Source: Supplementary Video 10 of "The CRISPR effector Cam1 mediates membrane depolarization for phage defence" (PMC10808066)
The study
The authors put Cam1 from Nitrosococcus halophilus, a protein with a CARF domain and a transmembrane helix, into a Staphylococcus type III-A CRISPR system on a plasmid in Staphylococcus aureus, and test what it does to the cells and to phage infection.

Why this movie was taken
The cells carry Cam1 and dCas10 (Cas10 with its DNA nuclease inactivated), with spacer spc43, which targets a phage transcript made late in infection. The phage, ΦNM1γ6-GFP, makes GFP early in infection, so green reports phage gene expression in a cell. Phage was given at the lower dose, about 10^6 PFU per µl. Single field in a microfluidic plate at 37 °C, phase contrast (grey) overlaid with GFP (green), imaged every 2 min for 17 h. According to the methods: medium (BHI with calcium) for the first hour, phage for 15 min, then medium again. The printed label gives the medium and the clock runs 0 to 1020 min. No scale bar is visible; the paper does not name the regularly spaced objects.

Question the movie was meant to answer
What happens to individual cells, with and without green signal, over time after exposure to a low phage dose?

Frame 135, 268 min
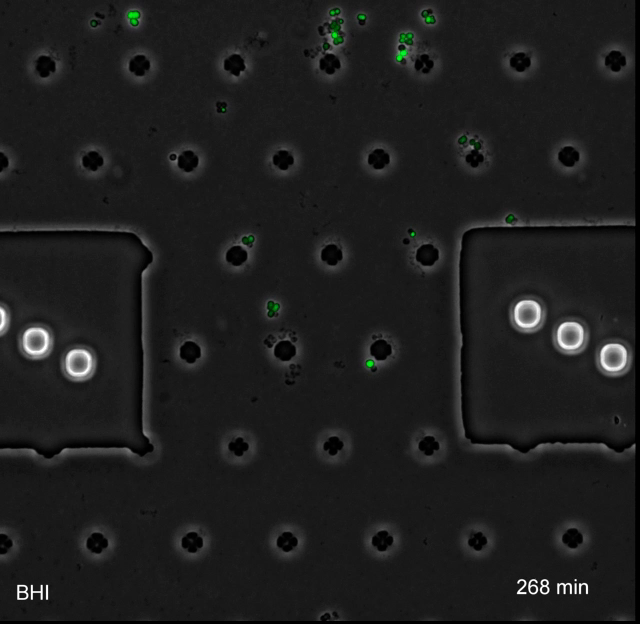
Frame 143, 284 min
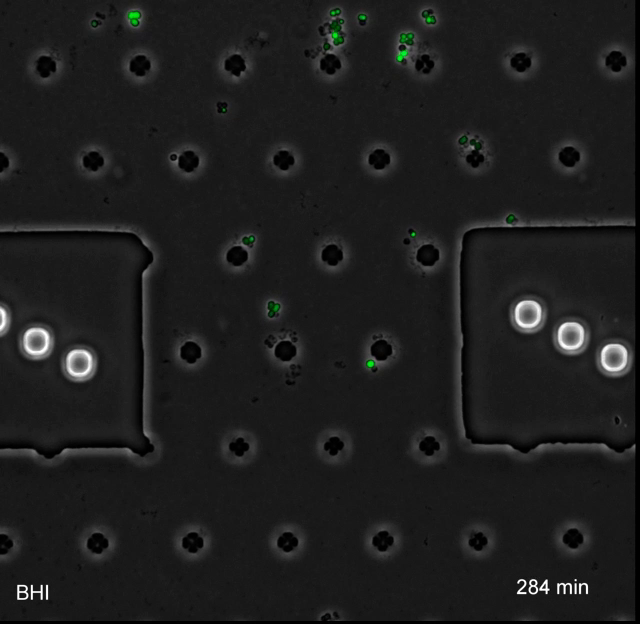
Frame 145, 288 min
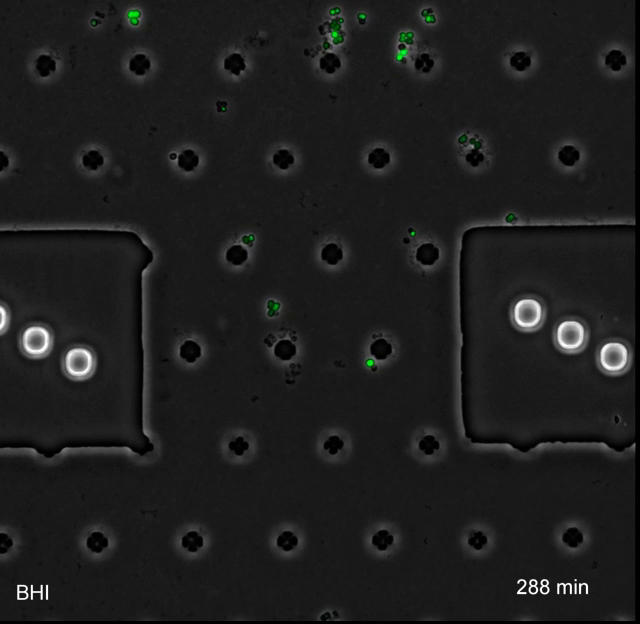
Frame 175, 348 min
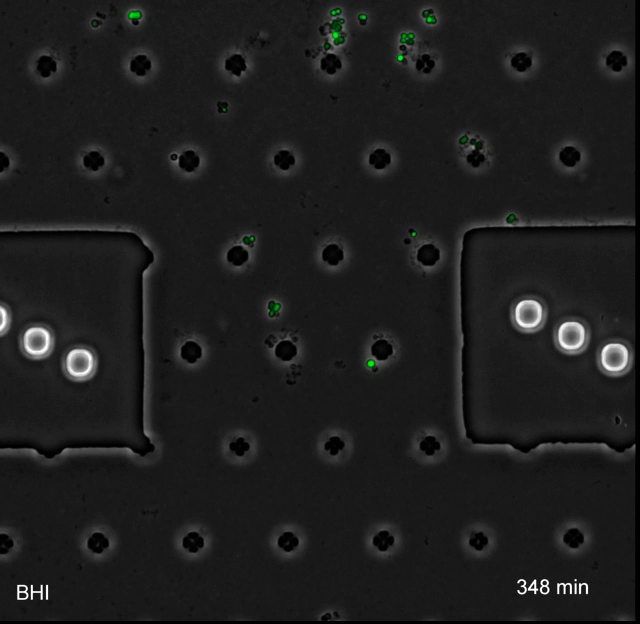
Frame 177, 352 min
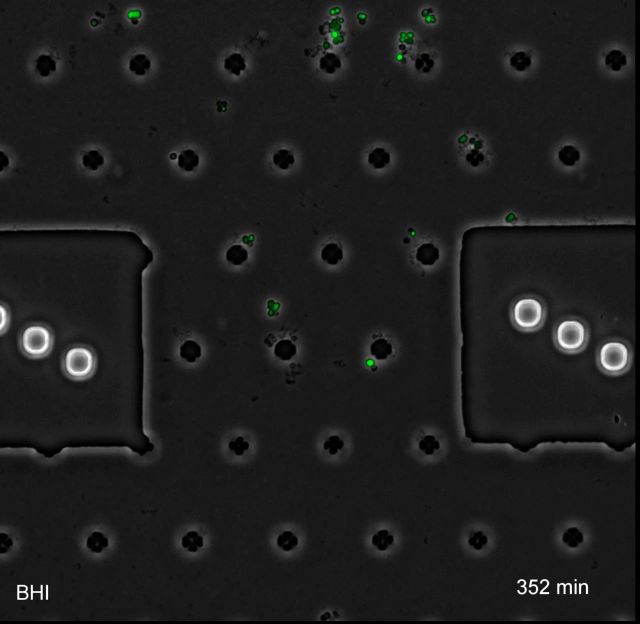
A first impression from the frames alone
The cells that switch on GFP latest include the brightest and longest-lasting survivors. Seen: the cell below the support lights at about 182 min, roughly 100 min after the first cells, then becomes the brightest in its area and stays lit and undivided to 1020 min. In the top-left cluster a cell that had been growing without GFP switches on near 230 min, and this cluster also stays among the brightest to the end, although one member is lost near 323 min. By contrast, the groups that lit first, around the central support at about 82 min, were mostly pale remnants by 144 to 176 min. Inference: late or slow phage expression may give the late-transcript-triggered Cam1 response time to act before lysis. Fewer phage genomes per cell, or an ageing host that cannot complete the lytic cycle, would also fit. Only two late cells are involved.

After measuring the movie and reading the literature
Cells lighting up late burst later
Bacteria that switch on the phage's green signal late burst later than early ones (2 of 12 against 33 of 49 lost within 100 minutes), but the same was counted in one movie without a CRISPR target, so Cam1 is not needed to explain it.

No movie lacks Cam1, phage genomes were not counted, and growth was measured by group, not by cell. So the cause is untested.

What is seen is real and wider than two cells. The cell under the right support starts to glow at about 178 min and the top-left late cell at about 230 min; both keep their GFP to 1020 min. The top-left member lost at 322 min is the early-lit sister, and late cells are not the brightest at peak; they win by outlasting others.

Among 61 regions in 18 groups, 2 of 12 late ones (onset from 112 min) lose GFP abruptly within 100 min of onset, against 33 of 49 early ones. Resampling whole groups gives a difference of 0.51 (0.28-0.72). Much of this is delay: 5 of 12 late regions are lost in the end. The cuts were set after seeing the data, and late regions sit in 5 groups.

The Cam1 explanation is not supported. In Video 5, the no-spacer control by its legend, 1 of 11 late and 27 of 40 early regions are lost within 100 min. Videos 9 and 6 agree (0/7 against 31/60; 2/8 against 46/58). But in Video 9 loss over the whole film is not significantly different and late cells do not retain more GFP, and at group level onset does not significantly predict the fraction ever lost in any of the three other movies. Text and legends swap Videos 5 and 6; a field match for Video 6 supports the legends.

Group growth before phage goes with earlier onset here (rho -0.54) and in Video 9 (-0.70), not significantly in Videos 6 and 5. I infer that slow hosts start and finish the phage cycle late. Several measurements resist this: growth did not predict loss here, it leaned the wrong way in Video 9 by one measure, sisters in the same pair lit 60 to 120 min apart, and an undividing cell in Video 9 still burst. Fewer genomes per cell, or a second wave of infection, remain open.

The source text, Fig. 5e and Extended Data Fig. 9g report GFP, arrest and some lysis, with no onset-fate relation in what I read. The nearest paper opened, PMC10491631, already links slow growth to phage survival in single E. coli cells. What is left is the onset-to-delay relation in S. aureus: a modest new case. A decisive test is single-cell growth, labelled genomes and matched dose, with and without Cam1.

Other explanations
(a) Late expression gives Cam1 time to act (first reader): about 10% as main cause. For: Cam1 and a targeting spacer are present here. Against: same relation in the no-spacer movie (1/11 against 27/40). Not excluded as a smaller contribution; a Cam1-lacking strain was not filmed.
(b) Fewer phage genomes per cell: about 20%. For: slow-rising early cells are lost less here (0.58 against 0.88), and it can differ between sisters. Against: GFP rise did not predict loss delay among lost cells (rho 0.01). Untested: genomes were not labelled.
(c) Second-wave infection by released phage: about 15%; may set the very late onsets (178 and 230 min, after first losses at 120 min). Against for one cell: the support cell lit at 178 min, before its touching sister was lost at 184-188 min; more distant burst cells remain possible sources.
(d) Threshold, drift, fading or follow-up artefact: about 5%. Against: three thresholds agree and time is counted from onset.
(e) Chance from two cells: unlikely, because the GFP relation holds without onsets >=140 min; but group numbers are small.

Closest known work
Nearest opened: PMC10491631 (passages), single E. coli cells with T4: slow growers survive in isolation, and it cites shorter eclipse and latent periods at faster growth. Same: single-cell link between slow host growth and surviving phage. Different: organism, phage, no phage GFP onset, no CRISPR. Left as new: in S. aureus, onset time of early phage GFP goes with delay to loss, with and without a targeting spacer, and group growth before phage goes with onset in 2 of 4 movies.
PMC10808066 (source, opened): GFP, arrest and some lysis; no onset-fate relation found. PMC11708336 (passages): type III-A Csm6, GFP phage, growth arrest; no onset-fate analysis in those passages.
Openings only, not opened: PMC5911998 (T4 and host growth rate), PMC11323501 (variable lysis time), PMC10761892 (phage replication suspended in dormant hosts), PMC9040582 (growth-dependent predation, S. aureus populations).

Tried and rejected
Cam1-timing reading (relation also in the no-spacer movie). Top-left loss at 322 min as a late cell (it is the early sister). GFP rise as predictor of loss delay among lost cells (rho 0.01 here, -0.25 Video 9, -0.15 Video 6, but -0.40, p=0.012, in Video 5). Growth as predictor of loss: about zero here, wrong-way trend in Video 9, expected direction only in Video 5 (0.74, 8 groups, p=0.037). Group-level onset against fraction ever lost: -0.47 here, but +0.20 in Video 9, -0.35 in Video 6 and -0.10 in Video 5, none significant. Group-level GFP in Video 5 depends on the measure: onset against GFP at 300 min 0.93, against GFP at 600 min 0.35, p=0.56 (5 groups). Field position: x 0.35, y -0.37 here; in Video 6 y is -0.69 to -0.91, so position may matter there. The dark-area growth estimate failed in Video 5 and was replaced by integrated darkness.

